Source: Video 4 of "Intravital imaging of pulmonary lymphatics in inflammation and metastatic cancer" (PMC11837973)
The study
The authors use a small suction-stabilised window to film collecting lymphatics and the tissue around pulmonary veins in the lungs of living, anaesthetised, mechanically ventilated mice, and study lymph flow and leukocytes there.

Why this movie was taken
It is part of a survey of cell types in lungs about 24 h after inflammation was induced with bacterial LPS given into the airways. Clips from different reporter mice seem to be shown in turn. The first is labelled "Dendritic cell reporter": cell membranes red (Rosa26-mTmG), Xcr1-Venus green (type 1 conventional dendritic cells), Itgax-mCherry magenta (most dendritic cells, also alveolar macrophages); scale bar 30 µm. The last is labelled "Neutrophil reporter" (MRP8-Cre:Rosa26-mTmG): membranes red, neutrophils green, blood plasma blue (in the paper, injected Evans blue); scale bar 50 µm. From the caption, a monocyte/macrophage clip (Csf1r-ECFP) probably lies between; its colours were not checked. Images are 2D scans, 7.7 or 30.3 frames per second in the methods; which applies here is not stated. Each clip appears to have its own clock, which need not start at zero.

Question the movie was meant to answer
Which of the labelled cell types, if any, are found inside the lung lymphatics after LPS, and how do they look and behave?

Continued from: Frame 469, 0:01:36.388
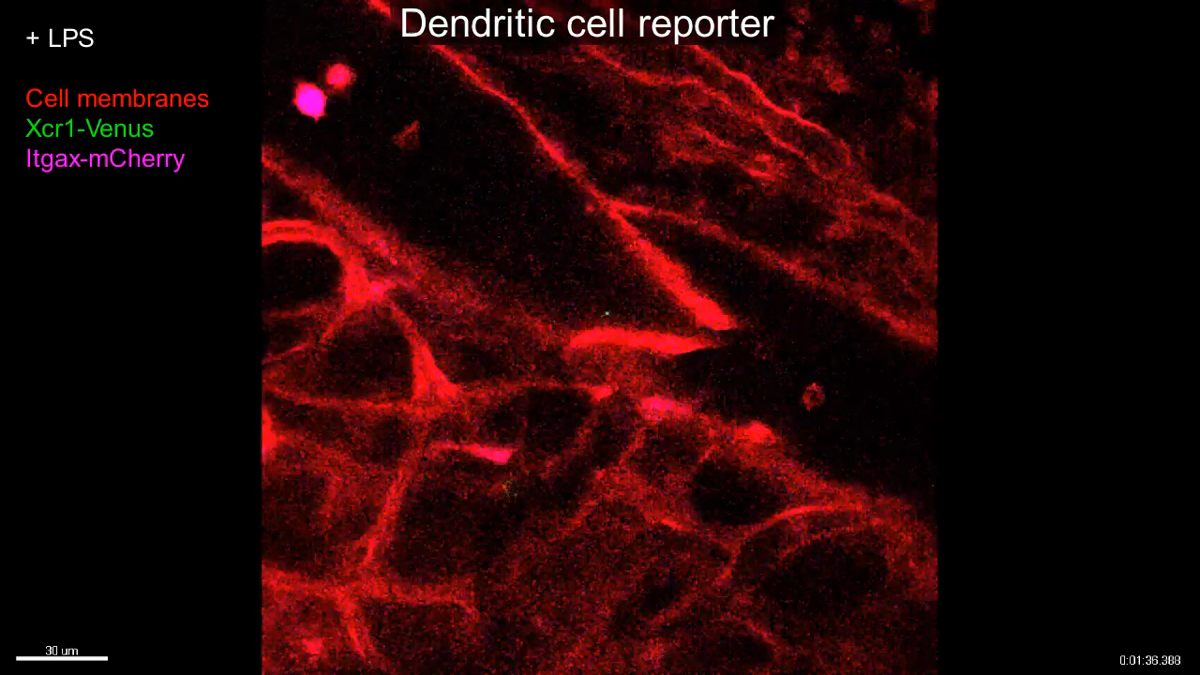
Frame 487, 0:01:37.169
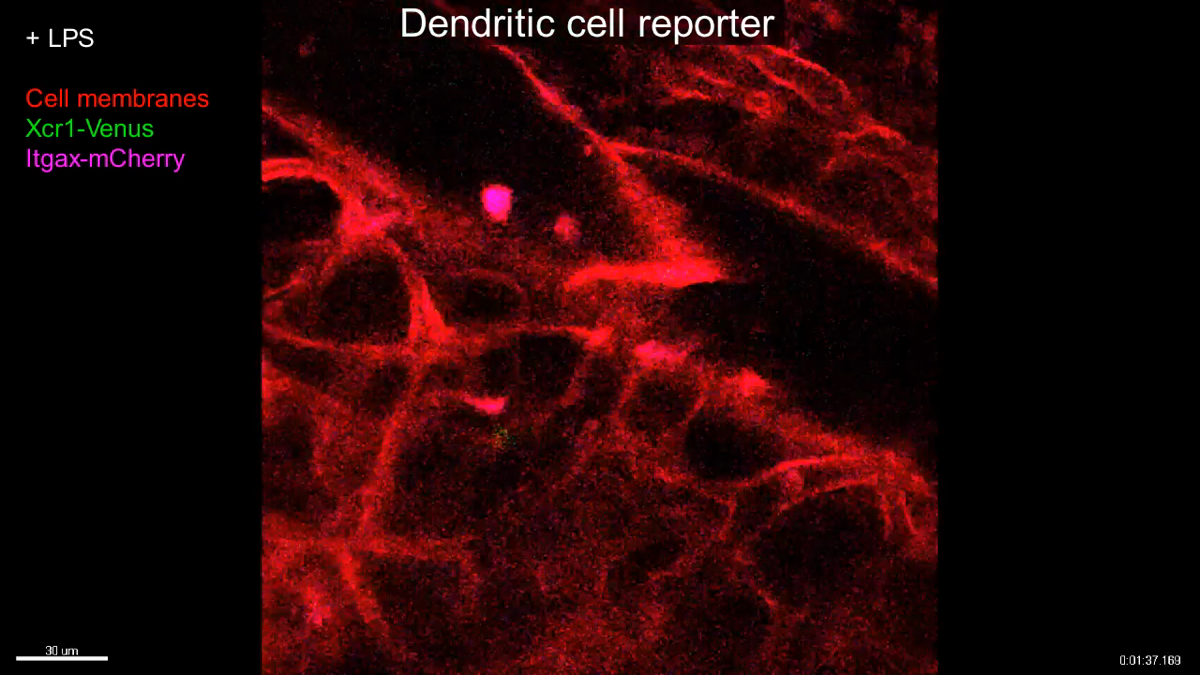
The ventilated lung completes another breathing cycle, and this lymph moves forward in two surges with a pause between them. As the tissue swings one way by about 16 µm, the Itgax-mCherry cell and the membrane-labelled cell ahead of it advance at roughly 160–220 µm/s relative to nearby tissue, and the cell beyond the valve leaves downstream. On the return swing they nearly stop, without clear backflow. They then restart at about 65 µm/s, and the mCherry cell accelerates to about 170–200 µm/s on the next matching swing, strengthening the link between breathing and flow.

During that last surge, the mCherry cell's fainter companion pulls ahead, widening their separation from about 15 to 24 µm, so my hint that they adhere now looks wrong; shear is probably separating independently carried cells. The membrane-labelled cell is lost near the valve, so its crossing is unproven.

The leaflet tips stand apart as each surge builds, about 0:01:36.5 and again at 0:01:37.0, and meet as the lung swings back between them. Two openings half a second apart, each with forward flow, favour a valve working once per breath over a chance change of focus. The leaflets then blur together at the end of the second stroke.

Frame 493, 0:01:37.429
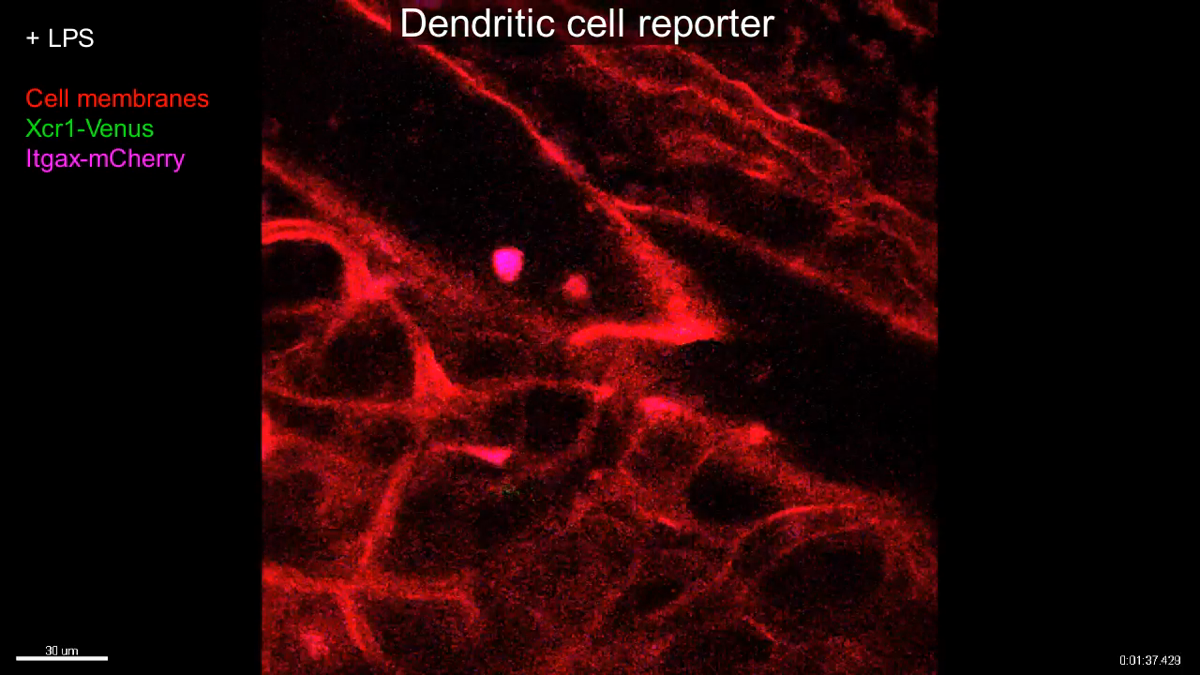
Lymph flow has nearly stalled again as the lung makes its return swing, holding the Itgax-mCherry cell and its fainter companion upstream of the valve. The tissue shifts by about 18 µm, mostly in the first 0.13 s, and the bright cell simply rides along with it while the companion slips back by perhaps 3 µm. As the tissue slows, both creep toward the valve at roughly 30–45 µm/s, against about 170 µm/s in the surge just before. Breathing-driven pumping again fits: one swing propels lymph and the reversal halts it.

The companion stays about 21–23 µm ahead, so the gap that widened during the surge stops growing once flow slackens, as expected if shear separated two independent cells.

The leaflets now converge into a sharper V with no visible gap. That would suit a valve closing as forward pressure falls, but refocusing after the tissue swing could look the same. Itgax-mCherry cells beside the alveoli stay in place relative to the tissue.

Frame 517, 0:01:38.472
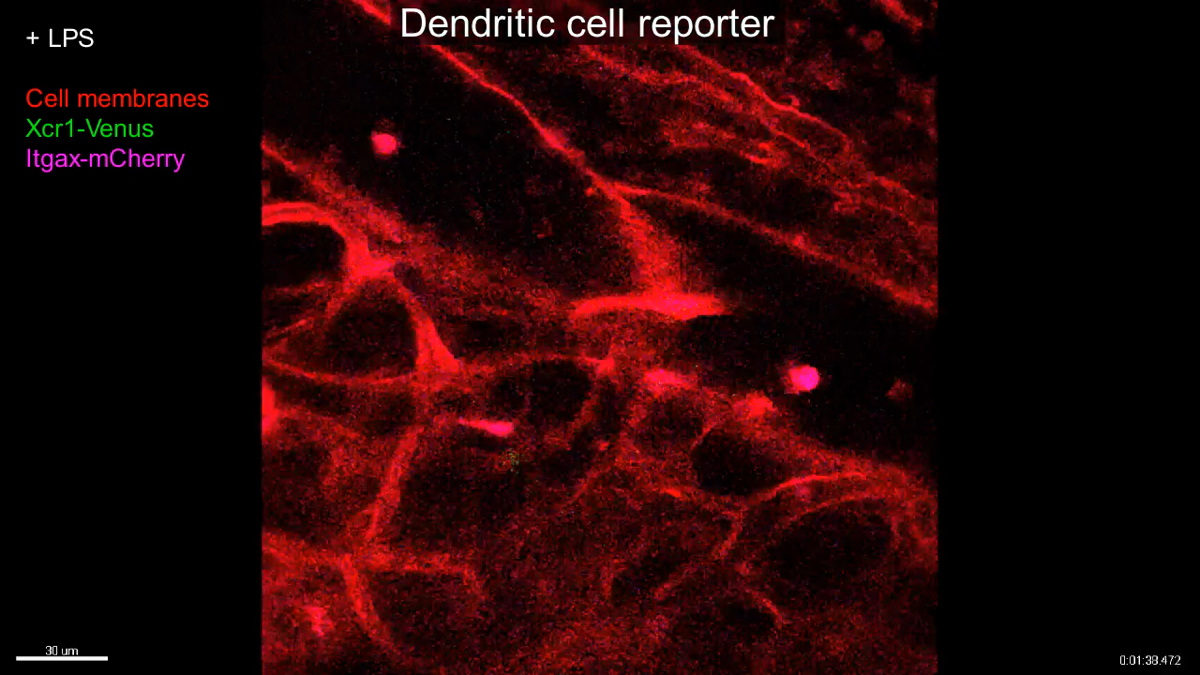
Breathing-linked pumping gives this lymph two more surges about half a second apart, each coinciding with the tissue's roughly 15 µm swing in the propulsive direction. In the first, the companion cell apparently crosses the valve at about 170 µm/s, and its brighter Itgax-mCherry signal beyond the leaflet probably reflects better focus. The larger mCherry cell advances only about a third as fast. In the second, a new mCherry cell, just arrived upstream, moves at roughly 200 µm/s. The bright and faint cells beyond the valve probably advance together at 130–145 µm/s, but the larger upstream cell is lost near the leaflets, so the bright one could instead be that cell after a faster crossing.

As the tissue returns after each surge, the upstream cell slips back, about 4 µm and then 8–9 µm, while cells beyond the valve hardly move relative to their surroundings. That asymmetry suggests the valve resists reflux, although uneven lung deformation could contribute and closure is not visible. No clear Xcr1-Venus cell is in the lumen now, so these mCherry cells could be other dendritic cells or macrophages.

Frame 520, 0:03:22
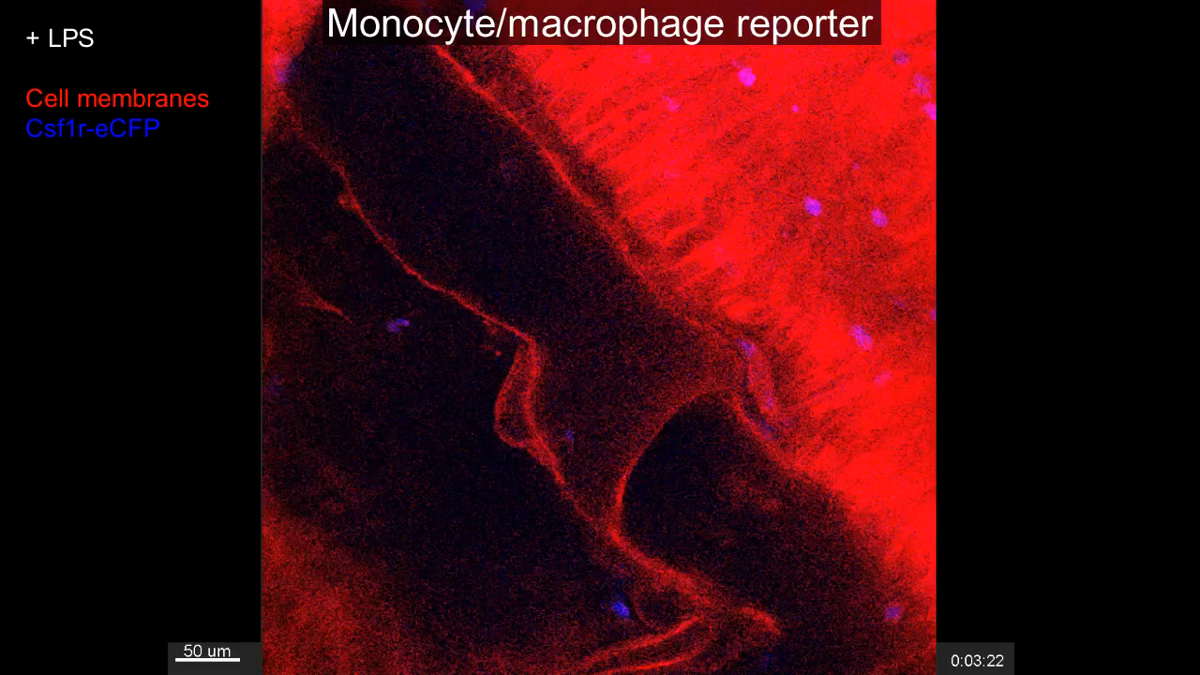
The movie now moves to a different mouse, so nothing here continues the dendritic cell flow. Csf1r-eCFP marks monocytes and macrophages, though in other work Csf1r reporters can also label some neutrophils and dendritic cells.

After LPS, these cells lie mainly outside the lymphatic here. The vessel is probably the roughly 140 µm-wide dark channel, where a curved membrane-rich leaflet crosses toward the opposite wall, with a dark sinus behind it. Most clear eCFP cells, about 10–15 µm across, sit in the bright striated tissue alongside. That is probably the cardiac muscle sleeve of a pulmonary vein, so they could be resident macrophages or recruited monocytes. Two more lie at the ends of an elongated structure beside the leaflet's attachment, perhaps a small blood vessel.

The lumen holds at most two faint eCFP specks, one near the wall upstream of the valve if flow follows the leaflet's shape. They could be out-of-focus cells. One frame cannot show whether any cell is entering, crawling or drifting.

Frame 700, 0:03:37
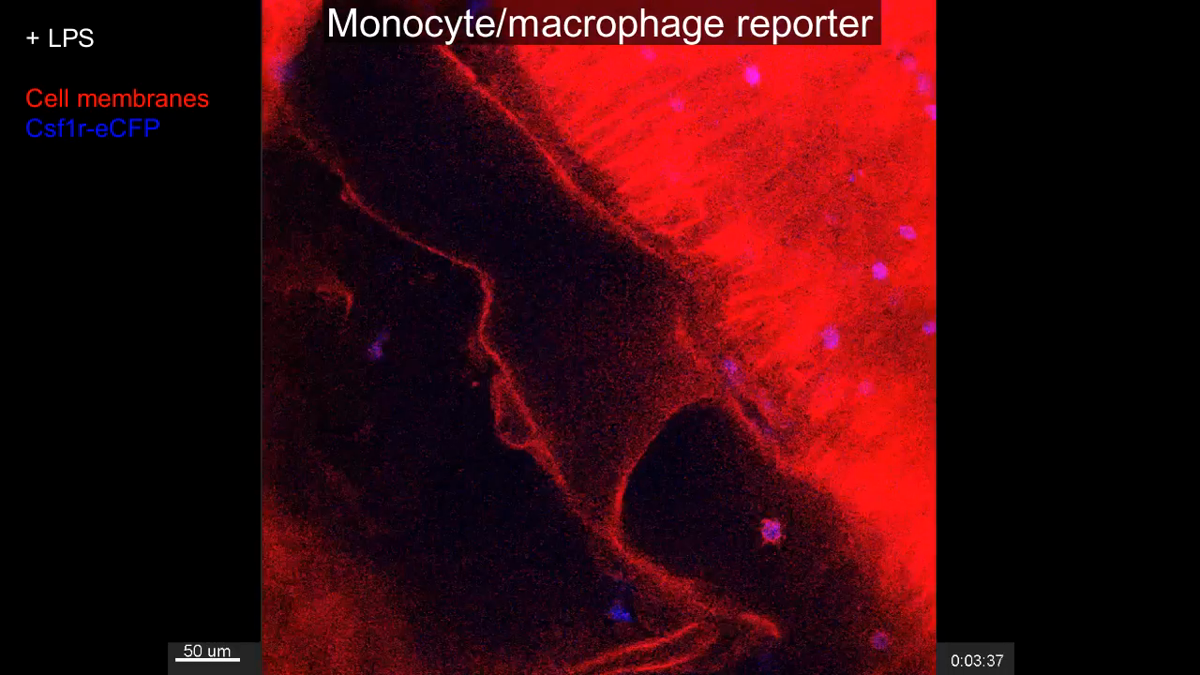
Lymph carries Csf1r-eCFP cells to and fro through this vessel, so after LPS the monocyte/macrophage lineage is inside the lymphatic as well as around it. This corrects my impression of a nearly empty lumen: near 0:03:27 three eCFP-positive cells are in view, one ruffled and upstream, one compact beyond the valve, and a small one at the leaflet's base.

The ruffled, membrane-rich cell enters by about 0:03:25 and nears the valve beside the muscle. It jumps forward and back some 60–80 µm between views while the walls shift only about 10 µm, so its net drift is only about 15–20 µm/s. Near 0:03:33 it rounds the end of the leaflet, moving on by about 95 µm in roughly a second, then swings in the sinus with little net progress. Breathing probably stirs this lymph. The small cell appears alternately on both sides of the leaflet, so this valve may not seal, unless it passes above or below it. Its spiky outline, roughly 15–18 µm across, suits the ruffled cell being an activated monocyte or macrophage, though some dendritic cells look alike.

The compact cell lingers beyond the valve, drifting only a few µm per second. The eCFP cells in the tissue move only with it, fitting residents. The wall kinks probably reflect breathing during each scan, not contraction.

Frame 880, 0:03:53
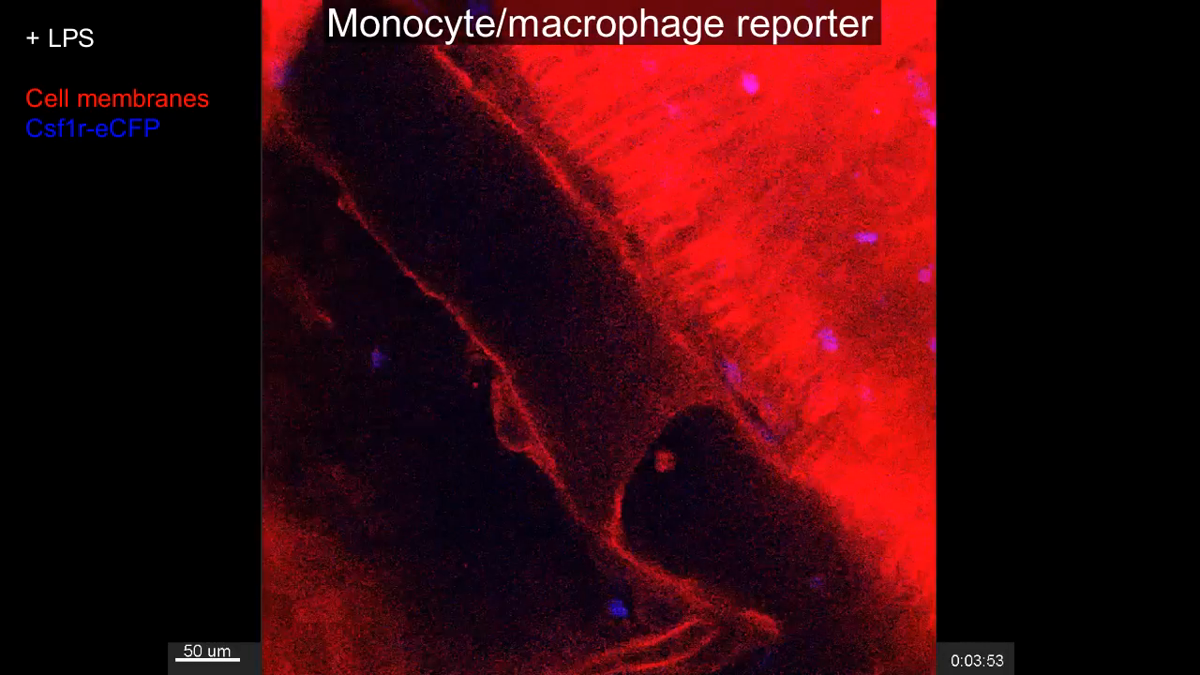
Forward transport through this lymphatic has faltered, and cells beyond the valve now seem to drift back toward it. The ruffled Csf1r-eCFP cell swings about in the sinus and leaves view by about 0:03:40, probably downstream. A compact eCFP cell stays beyond the valve, faint near the muscle-side wall at first. It is probably the one seen there earlier, since a matching cell can be followed in that place. From about 0:03:41 to 0:03:53 it drifts some 80 µm back toward the leaflet and away from the wall, about 7 µm/s net, while the leaflet barely shifts. Small strokes between views suggest that breathing stirs it. Slow reflux or an eddy in the sinus could carry it, or it could be rolling along the wall until it comes loose.

A membrane-rich cell with little eCFP now sits close behind the leaflet; a faint similar cell lay upstream half a second before, so it may just have crossed. It may be an eCFP-low leukocyte, since the faint eCFP spot farther downstream better fits the drifting monocyte/macrophage. No clear eCFP cell appears upstream. The valve may be holding back net reflux, though closure is unproven. Tissue eCFP cells remain in place, fitting residents.

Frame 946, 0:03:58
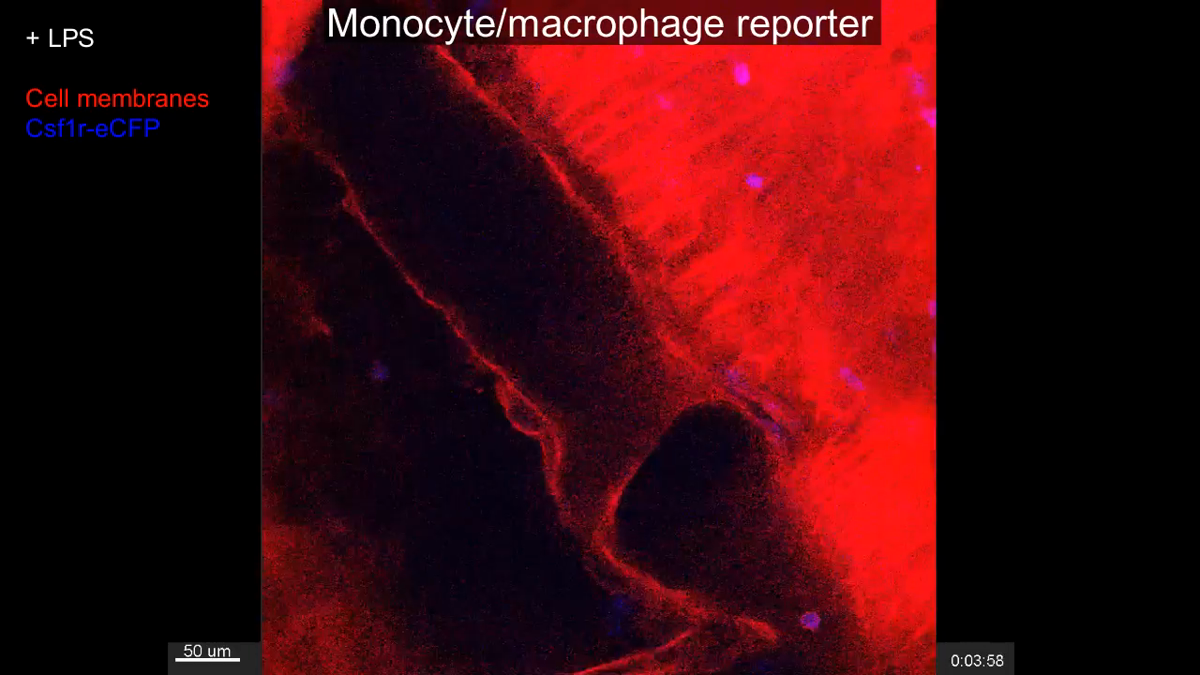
Weak forward transport seems to return in this lymphatic, after a last drift back toward the valve. Beyond the leaflet, a round Csf1r-eCFP cell about 12 µm across first comes back some 25–30 µm by 0:03:54. If later sightings are the same cell, it then moves about 45 µm downstream over roughly 3 s, near 13 µm/s, before almost stopping. Its back-and-forth path fits a monocyte/macrophage carried in slow, breathing-stirred lymph rather than crawling, although it drops from view at 0:03:55, so its identity is uncertain.

The eCFP-low cell leaves its place behind the leaflet within a second. A faint membrane-rich spot upstream at 0:03:54 is probably another cell, and similar spots beyond the valve soon afterwards could be either one, so no crossing or reflux through the valve can be claimed.

The leaflet stays curved, while the nearby wall bends, probably from breathing during the scan; opening cannot be judged. No eCFP-positive cell clearly arrives upstream, so delivery looks sparse and intermittent.

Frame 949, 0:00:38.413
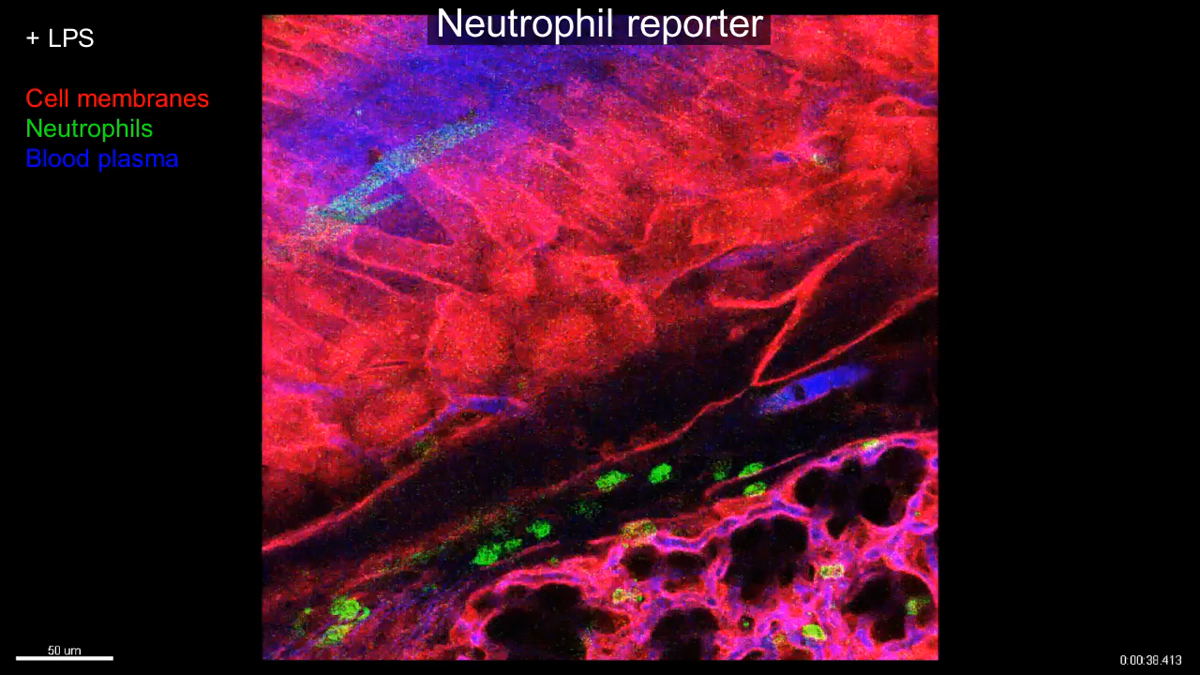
The movie now moves to a third mouse, in which LPS has brought neutrophils into the tissue around the lymphatic, with none clearly inside it. The vessel is probably the dark channel, roughly 40–50 µm wide, beside the pulmonary vein's muscle sleeve, because thin membrane-rich leaflets branch from its wall like a valve and its lumen holds little plasma dye.

About ten reporter-positive neutrophils, some faint, lie in the band between the lymphatic wall and the alveoli. This band also lacks bright plasma dye, so they have probably left the blood and occupy interstitial space, although it could be another lymph-filled space. Others sit in alveolar walls, where dye outlines the capillaries; these may be inside capillaries or emigrating.

A dye-bright elongated body below the valve could be a macrophage that took up dye or a small blood vessel. The long streak in the vein region could be a neutrophil smeared by blood flow or autofluorescent tissue. One frame cannot show crawling or entry into lymph.

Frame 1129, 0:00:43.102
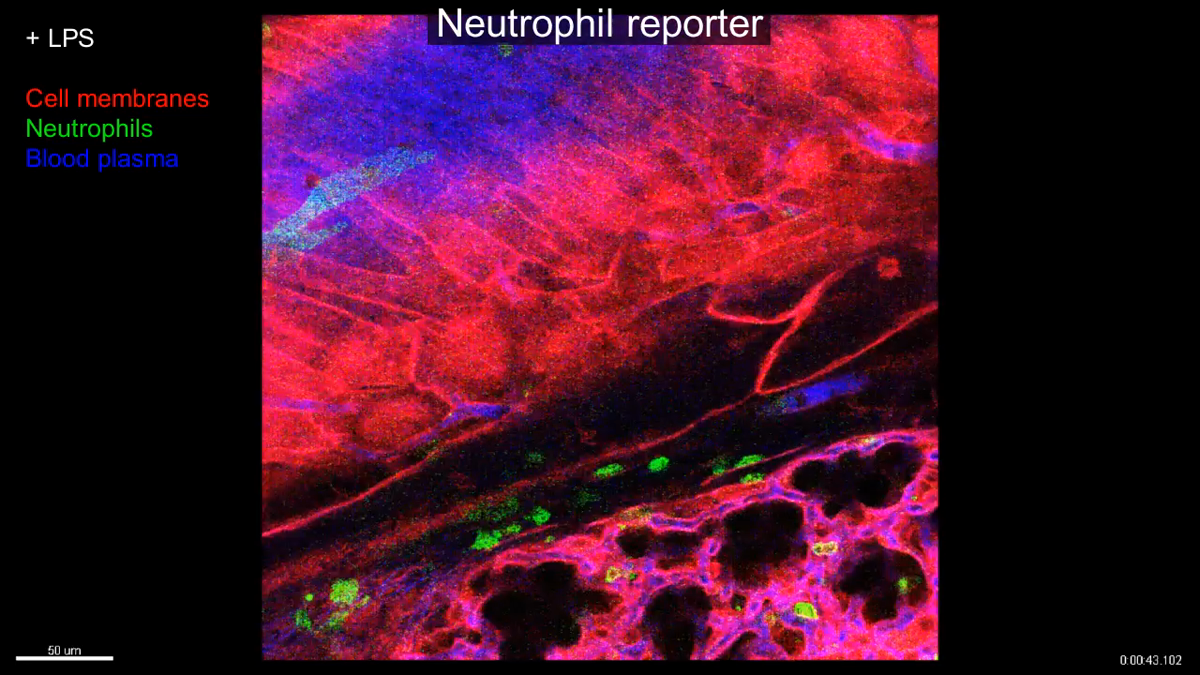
Lymph in this vessel is carrying leukocytes through a valve that opens with each breath, but the clear ones lack the neutrophil reporter. Rounded membrane-labelled cells, roughly 10–12 µm across, gather upstream; around 0:00:41.3–0:00:41.4 a small group passes the leaflet tips, at roughly 350 µm/s if matched correctly. The tips part about every 0.54 s, nine times here, and meet in between. Such regular timing, together with cells crossing, favours real opening and closing over chance focus shifts, though breathing also moves the tissue.

The neutrophils beside the lymphatic keep their places relative to the tissue. That fits interstitial cells, but 5 s is too short to detect crawling. A faint reporter-positive spot now lies just inside the lymphatic wall, perhaps one neutrophil in lymph or out-of-focus tissue signal.

In the plasma-rich vein, a reporter-positive cell advances about 65–80 µm in 4 s. If it is one cell, about 20 µm/s suggests a neutrophil rolling along venous endothelium, too slow for free flow and too fast for crawling. The long streak moves only with the tissue, so it is not a neutrophil smeared by flow, as I had suggested.

